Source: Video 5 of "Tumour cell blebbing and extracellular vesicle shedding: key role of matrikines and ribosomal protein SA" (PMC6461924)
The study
The authors expose cultured human tumour cells to elastin degradation products (EDPs, soluble fragments of the matrix protein elastin) and use live imaging, electron microscopy and biochemistry to test what the fragments do to cell shape, the cytoskeleton and the material cells release, and which receptor and signals are involved.

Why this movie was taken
It is the untreated control, without EDPs, for a matching movie of EDP-treated cells. HT-1080 human fibrosarcoma cells express mCherry-tagged myosin light chain (MLC, red), which reports where this part of the contractile actomyosin network lies. Cells are in a heated dish with 5% CO2, filmed by spinning disk confocal (63x oil objective). Z-stacks with 0.5 µm steps are shown as a 3D view in Imaris; the white box and grid are added by the software. The methods give about 22 s between stacks for 20 min; the printed clock runs from 0:00:00 to about 0:22:05. Single panel. Scale bar 15 µm.

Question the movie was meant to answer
How is myosin light chain distributed in cells without EDPs, and do its distribution and the cell outline change over time?

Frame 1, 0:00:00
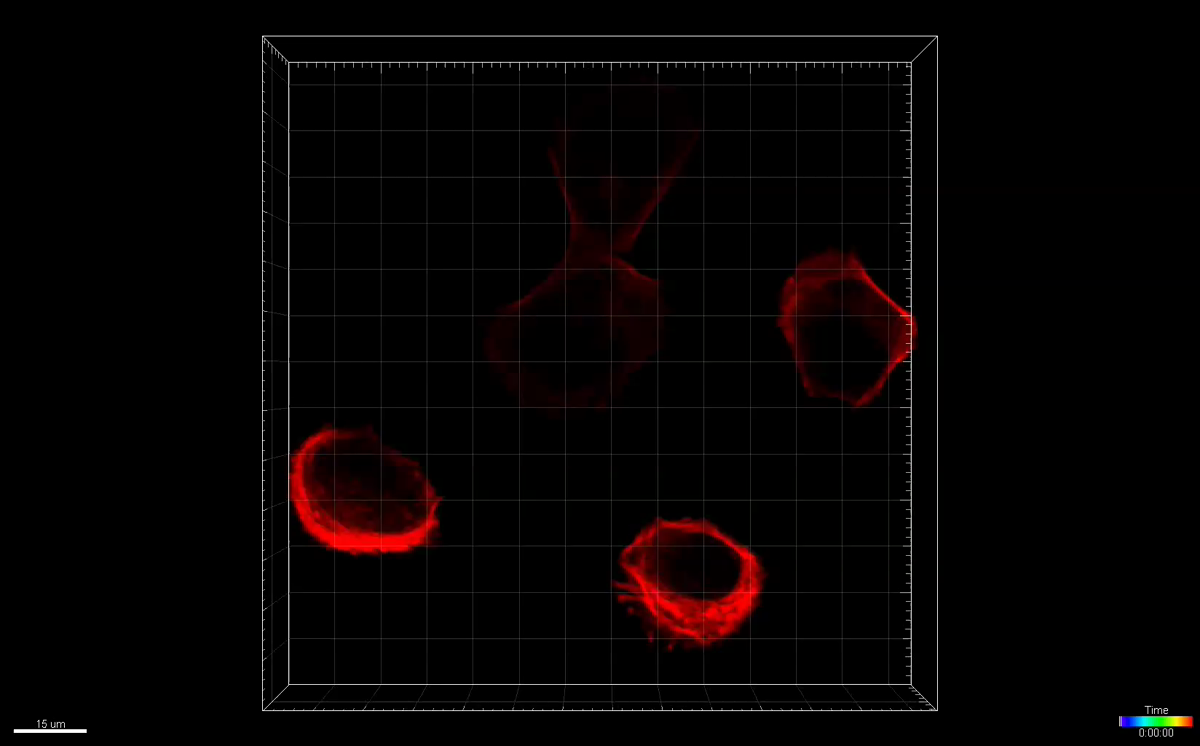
These fibrosarcoma cells hold their shape with an actomyosin cortex, a thin contractile network under the plasma membrane. In it, non-muscle myosin II pulls on actin filaments, and phosphorylation of its light chain (MLC), known from other work to depend on kinases such as ROCK and MLCK, switches on that pull. Cortical tension works against adhesion and actin-driven protrusion; raised locally, it can retract a cell's rear or drive blebbing. mCherry-MLC shows where the myosin is, not whether it is phosphorylated or how hard it pulls. Without EDPs, this movie sets the baseline of cortical remodelling against which treated cells can be judged.

At the start, MLC lies mainly along the cell margins, while the dark centres are probably nucleus and organelles that exclude it. The two brightest cells are asymmetric, each with MLC thickened into a band or meshwork along one side. In one, thin spikes extend beyond that side, possibly retraction fibres left by a withdrawing rear, though a single frame cannot show movement. The faint pair joined at a narrow neck has straight or inward-curved edges lined with MLC, as expected of contractile bundles spanning adhesions. Brightness differences between cells probably reflect expression level more than contractility. No obvious large rounded blebs are visible.

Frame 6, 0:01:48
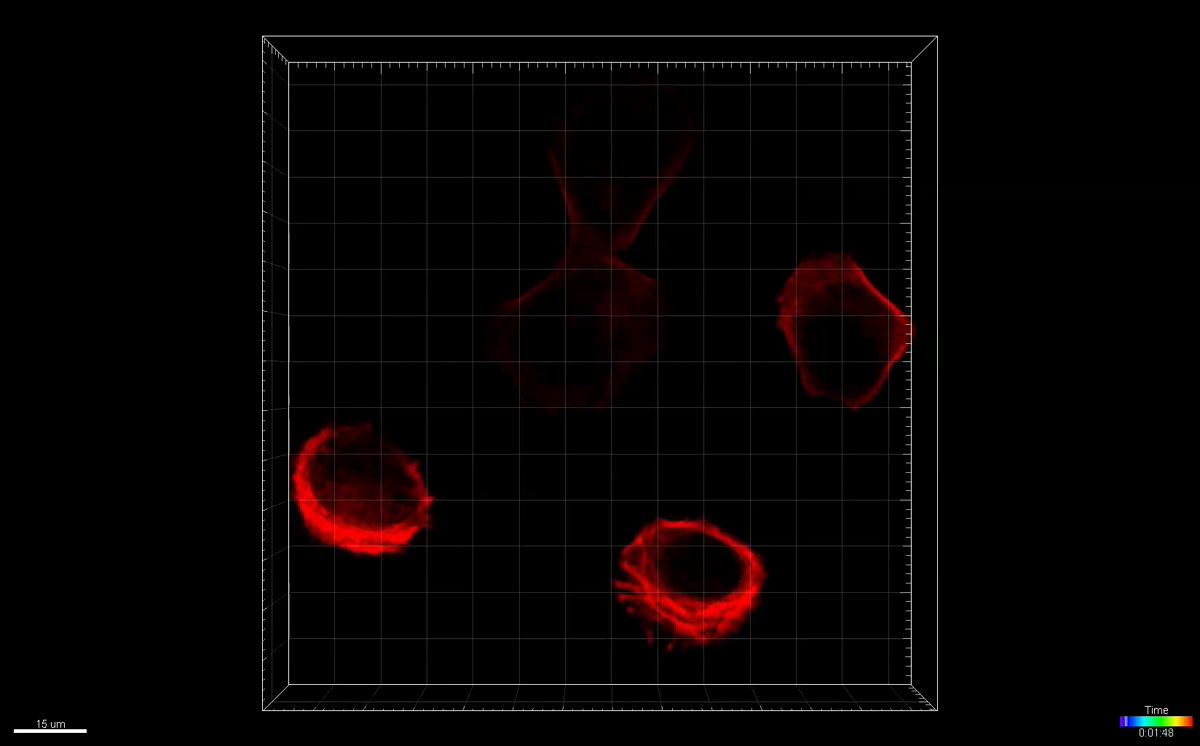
The brightest-banded cell is drawing in slightly while its cortex reorganises, as expected if myosin contracts a network that is also turning over. Over under two minutes its outline narrows by about 1 to 2 µm, mostly at the end away from the thick flank. Its smooth MLC band loosens into concentric strands with a ragged outer edge, and MLC over the previously dim interior roughly doubles. Myosin may be moving inward with contracting actin, but local assembly or a small change in cell height could look the same in this projection.

In the other bright cell, the meshwork sharpens into roughly parallel arcs that drift up to about 1 µm toward the dark centre, while its spikes stay in place. A network sliding inward past fixed spikes suggests that the spikes are anchored to the substrate. Because the adjacent edge has not clearly withdrawn, they could be adhesion-anchored ends of contractile bundles as well as retraction fibres.

The remaining cells largely keep their outlines, and no cell forms an obvious large bleb. Baseline remodelling is therefore local, and the MLC asymmetry persists.

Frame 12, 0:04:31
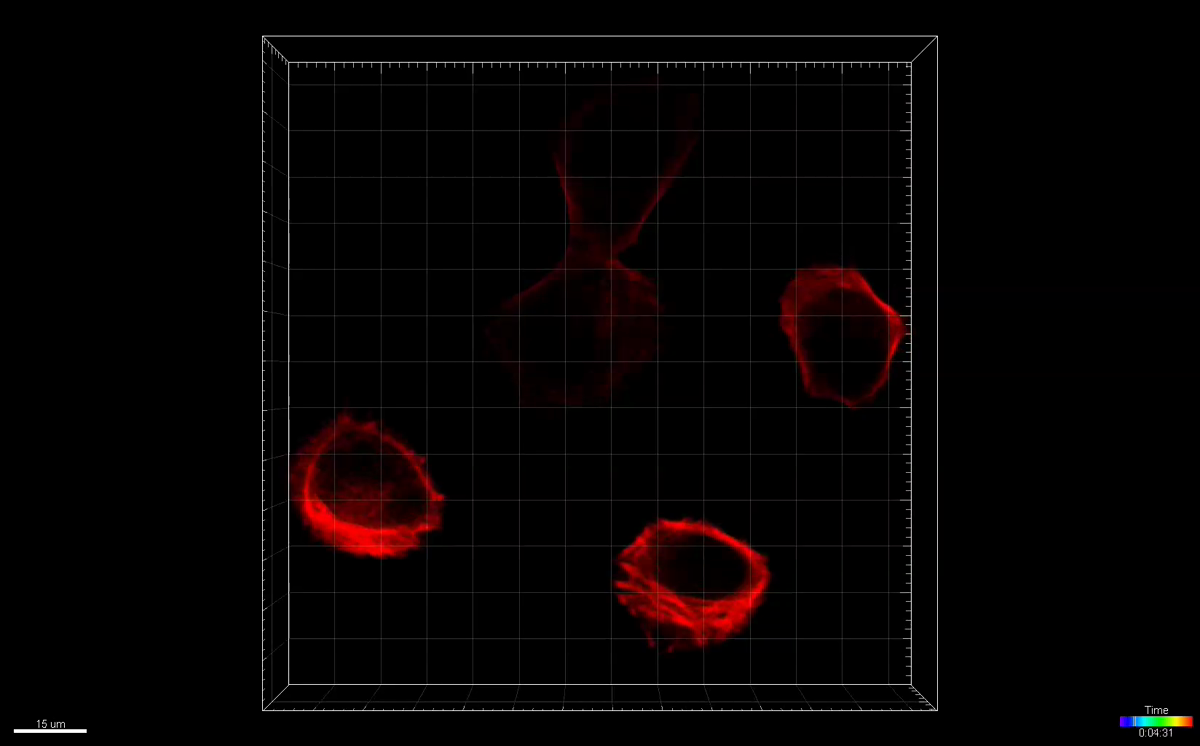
The brightest-banded cell reverses its earlier inward movement and spreads, so that narrowing was a short fluctuation rather than the start of retraction. Over about 2.7 minutes its margin advances roughly 2 µm at the thin upper end and at the pointed corner. MLC now forms a nearly closed ring. Along the side flank the edge stays put while its bright MLC arc travels about 2 µm inward, leaving a dimmer outer fringe. Probably actin assembly maintains the edge while flow and contraction carry myosin back, as in the lamella of other cells; actin itself is not labelled.

The isolated cell near the edge of the field does the opposite. Its top and outer corner withdraw about 2 µm, and MLC brightens along the edge that bends inward, consistent with local contraction, though folding could also concentrate the signal.

In the striped cell, bundles drift another 1 to 1.5 µm inward while the spikes stay in place, which favours an anchored edge over a withdrawing rear. The arc on its opposite side gains about a tenth in MLC. The lower faint cell has lost over half its MLC on one side since the start while the other flank gained, so its myosin is probably shifting across the cell. No obvious large bleb appears.

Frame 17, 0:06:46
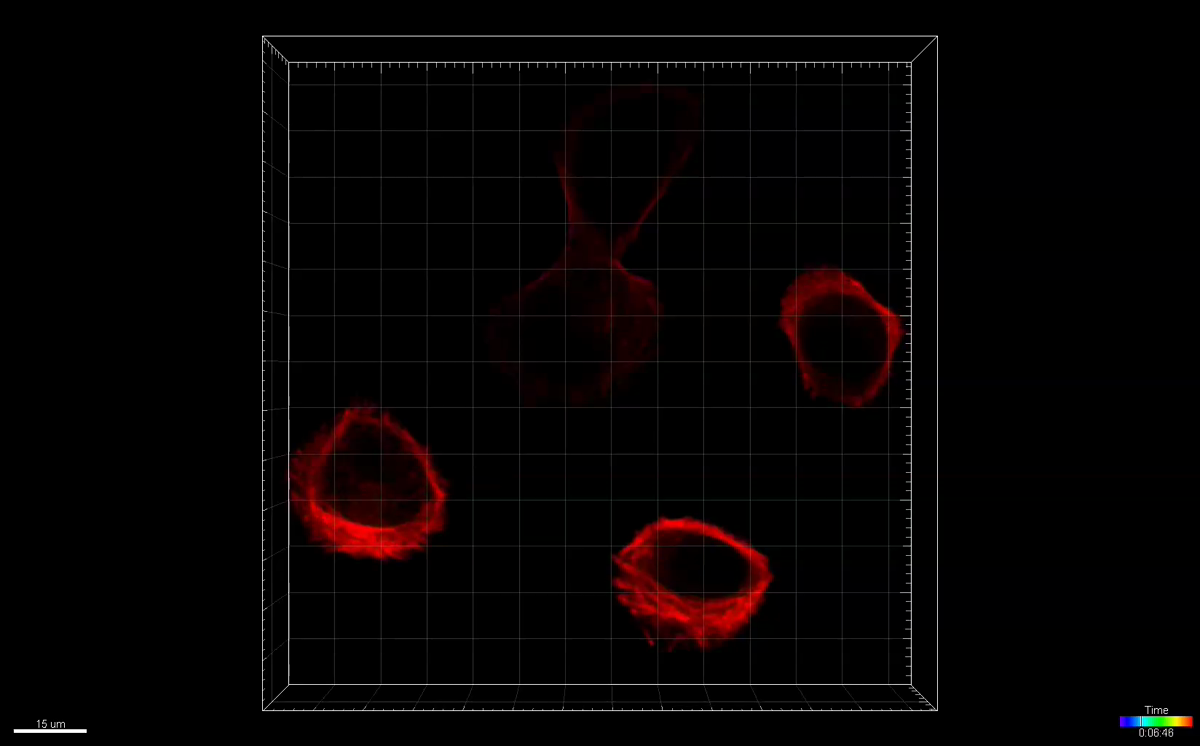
The brightest-banded cell keeps spreading while its myosin settles into an inner ring, which fits the earlier picture of protrusion ahead of contractile arcs. Over about 2.3 minutes its upper end advances roughly 2 µm and the notch beside its pointed corner fills in. On the side flank the MLC arc moves slightly inward and dims, and a second, fainter arc appears in the fringe outside it, so new myosin-bearing strands are forming near the edge as the older one moves away. Fine radial teeth mark this fringe. The central MLC patch also fades, perhaps through redistribution or a small height change; bleaching alone is unlikely, because the striped cell stays bright.

In the isolated cell, the bright inward-bent edge dims and partly straightens, so the suspected local contraction was transient. MLC now outlines a rounder interior, with a thin fringe beyond it at the lower flank.

The striped cell keeps its spikes and most of its bundles, with little outline change, but its myosin balance is shifting: the arc opposite the spikes now holds nearly 30% more MLC than at the start, while the spiked flank holds less. The lower faint cell is likewise more one-sided, with the flank that gained MLC stronger still. The baseline cortex is thus remodelled within minutes without obvious large blebs.

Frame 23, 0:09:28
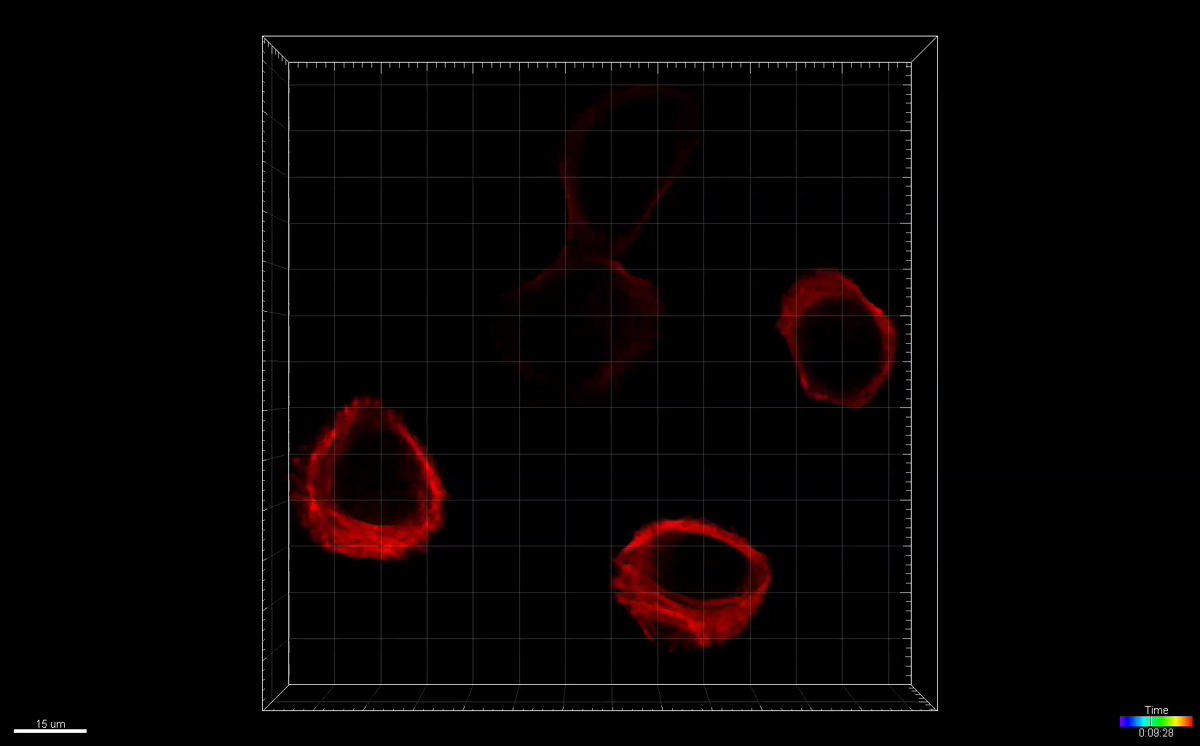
The brightest-banded cell sends its first MLC arc inward as a second forms behind it, so its lamella works as a conveyor of contractile strands. Over about 2.7 minutes the first arc travels about 3 µm and fades, and the second brightens nearer the edge. Such inward flow and fusion of arcs builds contractile bundles in osteosarcoma cells (PMC4714978). The upper end advances 1 to 2 µm, giving the cell a teardrop shape. MLC strengthens along the thinner side by about a fifth, and the flank fringe thins to scattered spikes. The central haze fades steadily, which a change in cell height could also cause. The thick basal band remains, so the original asymmetry is weakened rather than lost.

In the striped cell, neighbouring bundles merge into fewer, longer ones and some outer spikes fade, yet the outline barely moves. Its anchored network is therefore being rebuilt too.

The isolated cell pulls in its outer corner by about 1.5 µm and rounds up, consistent with local cortical tension. In the faint pair, MLC falls at the neck and in the lower cell but rises around the far rim of the upper cell. Redistribution therefore contributes, beyond bleaching, though the weak lower margin leaves its apparent withdrawal uncertain. No obvious large bleb forms.

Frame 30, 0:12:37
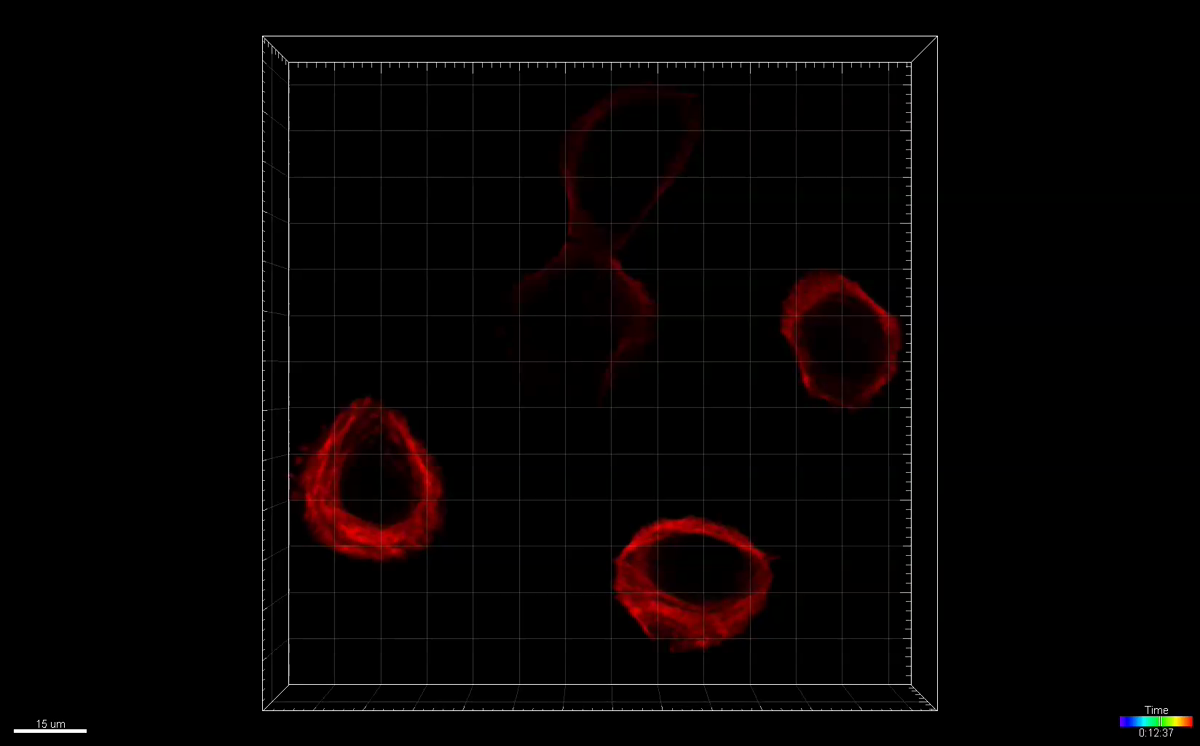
The brightest-banded cell switches from extending its tip to building up its myosin ring from within. Over about three minutes its outline barely moves, while the ring thickens inward, its dark centre becomes smaller and rounder, and new MLC strands appear behind the tip. The second flank arc moves inward by nearly 2 µm with the edge almost still. This supports rearward flow that brings myosin toward the nuclear region; local assembly could add to it, but a height change would not readily shift a discrete strand.

In the striped cell, the toothed flank smooths as MLC fills in between the spikes and the bundles pack closer. A thin MLC-bearing spike extends about 1.5 µm from the opposite corner in about a minute. The corner has not withdrawn, so the spike is probably an outgrowth, or myosin entering an existing fibre, rather than a fibre exposed by retraction.

The lower cell of the faint pair bends inward by 1 to 2 µm along one side, with a sharper MLC line tapering to a thin tail. This is consistent with contraction between anchored points; its other, fading margin remains uncertain. The upper cell's far rim gains more MLC while one straight side stays dim, so its cortex is also shifting.

The isolated cell shifts only about 1 µm. No obvious large bleb forms.

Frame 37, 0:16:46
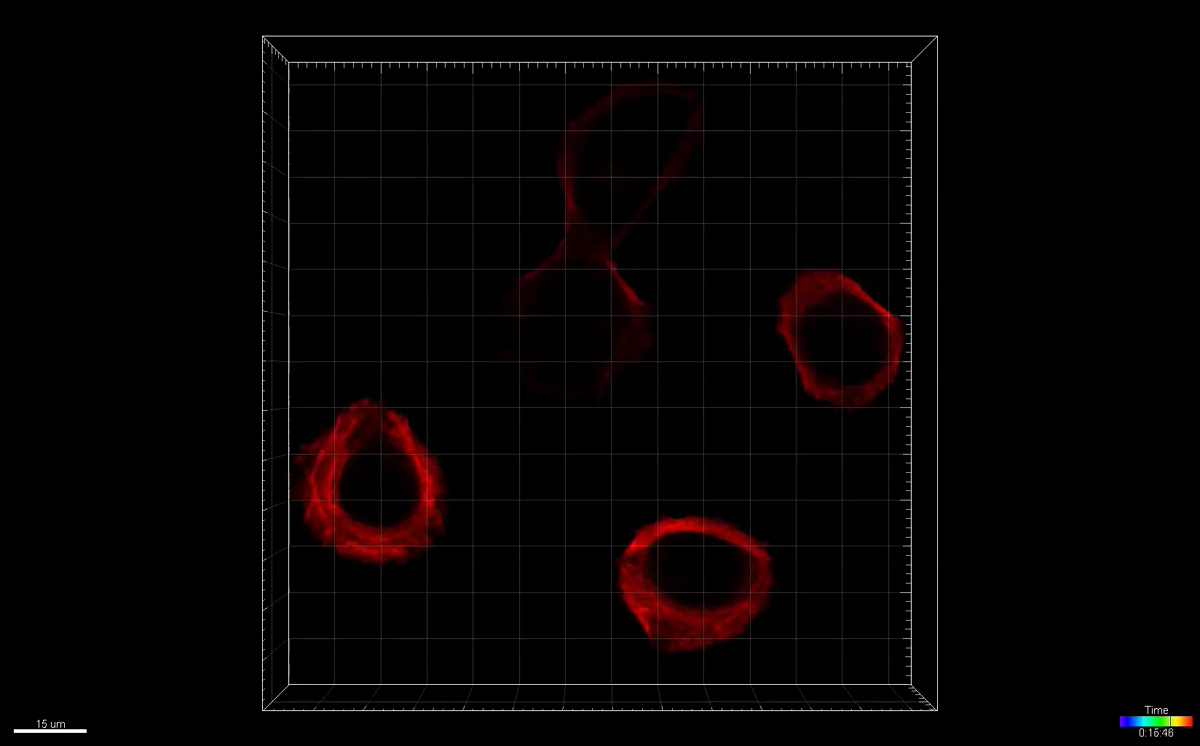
The cells hold their overall shape while their myosin is sorted into cleaner rings, so cortical remodelling continues without net contraction of the cell body. In the brightest-banded cell, the outline stays within about 1 µm over about three minutes. The second flank arc moves another 2 to 2.5 µm and becomes a smooth inner strand beside a sharply defined dark centre, while a third arc follows outside it. Behind the tip, MLC thins slightly at the edge and spreads inward, and the basal band loses about a fifth of its signal. Rearward flow thus keeps delivering arcs to the ring, probably with contraction compacting them.

The striped cell draws in one flank by about 1 µm and soon shortens its corner spike, which was short-lived like a filopodium. Its distinct bundles blend into a finer meshwork. MLC falls on this flank but holds steady in the opposite arc, which therefore stands out more. The isolated cell's inner ring becomes rounder and more continuous.

In the lower faint cell, the inward bend and its tail persist, while a dim rounded margin becomes visible opposite the neck. The margin that seemed to withdraw was therefore probably still there with weak signal, and contraction remains local to the bent side. No obvious large bleb appears.

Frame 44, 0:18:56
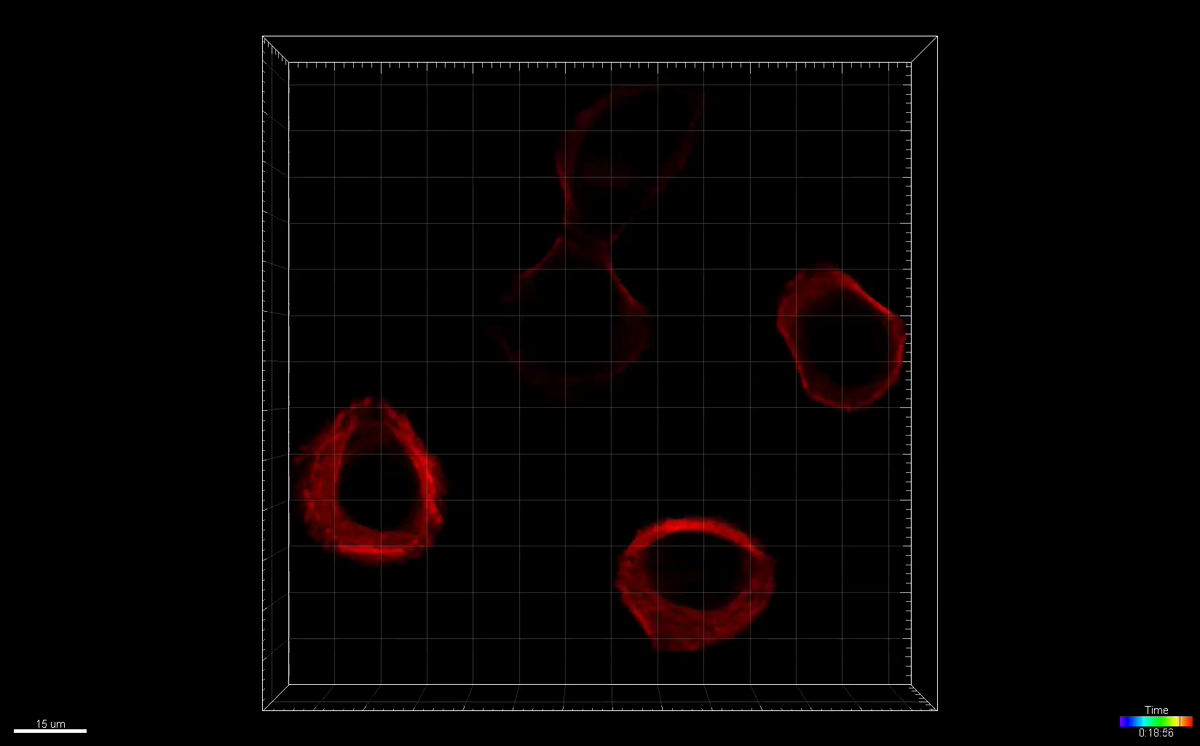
The cells keep moving myosin within an almost stationary outline, so contractile bundles are rebuilt without the cell body contracting. In the brightest-banded cell, MLC gathers within about a minute into a straight bar along the base, and the bar then persists. The inner strand on the thick flank creeps about 1 µm further and dims, the arcs behind it blur into a broader mesh, and a faint thin MLC arc now spans the tip just behind the edge. Probably basal filaments align under tension while flank bundles turn over once they reach the ring, though new local assembly could also build the bar.

The striped cell continues to lose distinct bundles as its opposite arc smooths. The arc keeps its MLC while the spiked flank loses about another eighth, so unequal loss now drives its changing asymmetry. In the isolated cell, the cortex thins and the top advances about 1 µm, suggesting slight relaxation or spreading.

The lower faint cell loses its thin tail and gains a smoother, more continuous MLC rim opposite the neck. The side that had bent inward moves out by about 2 µm, so that contraction was transient, while the rim opposite the neck stays where it was. This fits cortical myosin recruitment along a rounded margin, but the signal is too weak to exclude a change in height. No discrete large bleb is evident.

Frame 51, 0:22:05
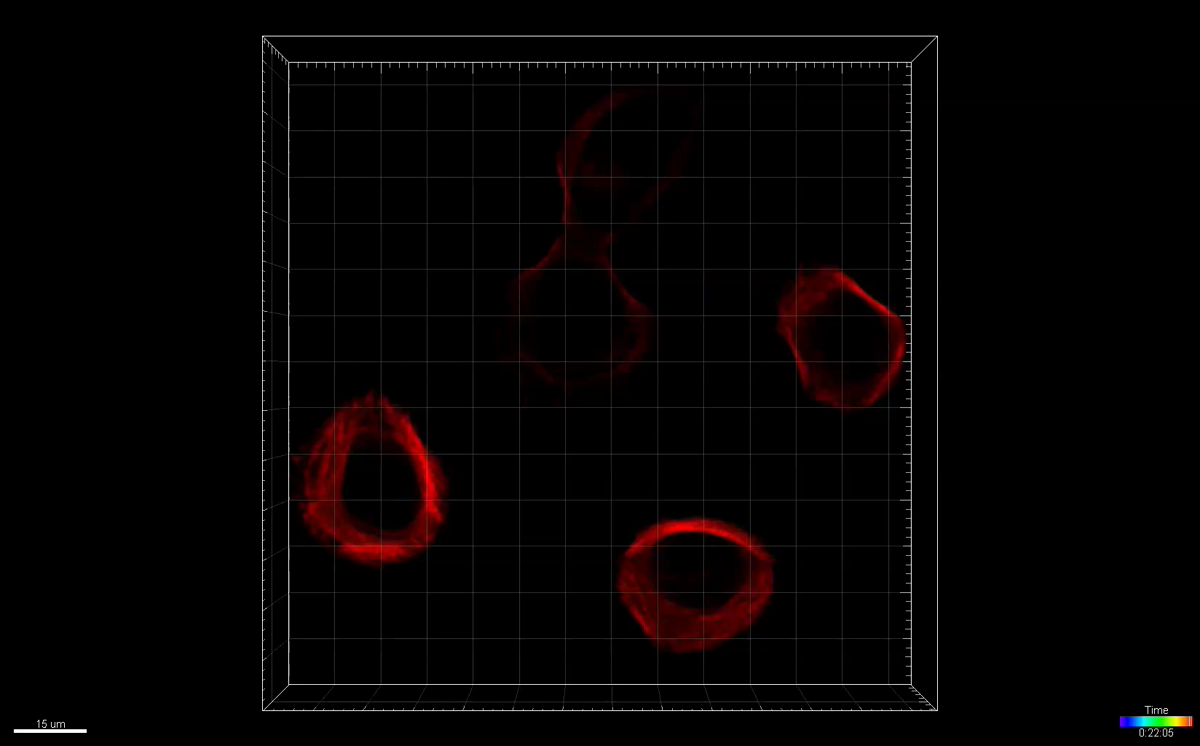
The cells end the control period still remodelling their actomyosin locally, with little change in overall shape. In the brightest-banded cell, MLC along one flank condenses into a thick, continuous band without gaining signal, while the opposite flank dims and its mesh separates again into lengthwise strands. A third arc there moves about 1 µm inward, and the thin arc across the tip brightens and also shifts inward as the tip gains about 1 µm. The basal bar persists but softens. Flow from the edge thus continues, and probably tension and filament turnover repeatedly bundle and loosen the network.

The isolated cell narrows its MLC along one straight edge into a sharper line, with a peak about a tenth brighter but no more MLC in total, as in a bundle tightening under tension. That edge does not move. The striped cell keeps its strong arc and outline.

In the lower faint cell, the brightest part of the rim lies 1 to 1.5 µm further in on one side, but faint signal remains outside it. Myosin is probably rearranging there rather than the cell clearly retracting; the video refreshes this weak signal only about every three minutes, so finer timing is lost.

Without EDPs, myosin therefore stays mainly cortical but dynamic, and no obvious large blebs appear in the frames examined.

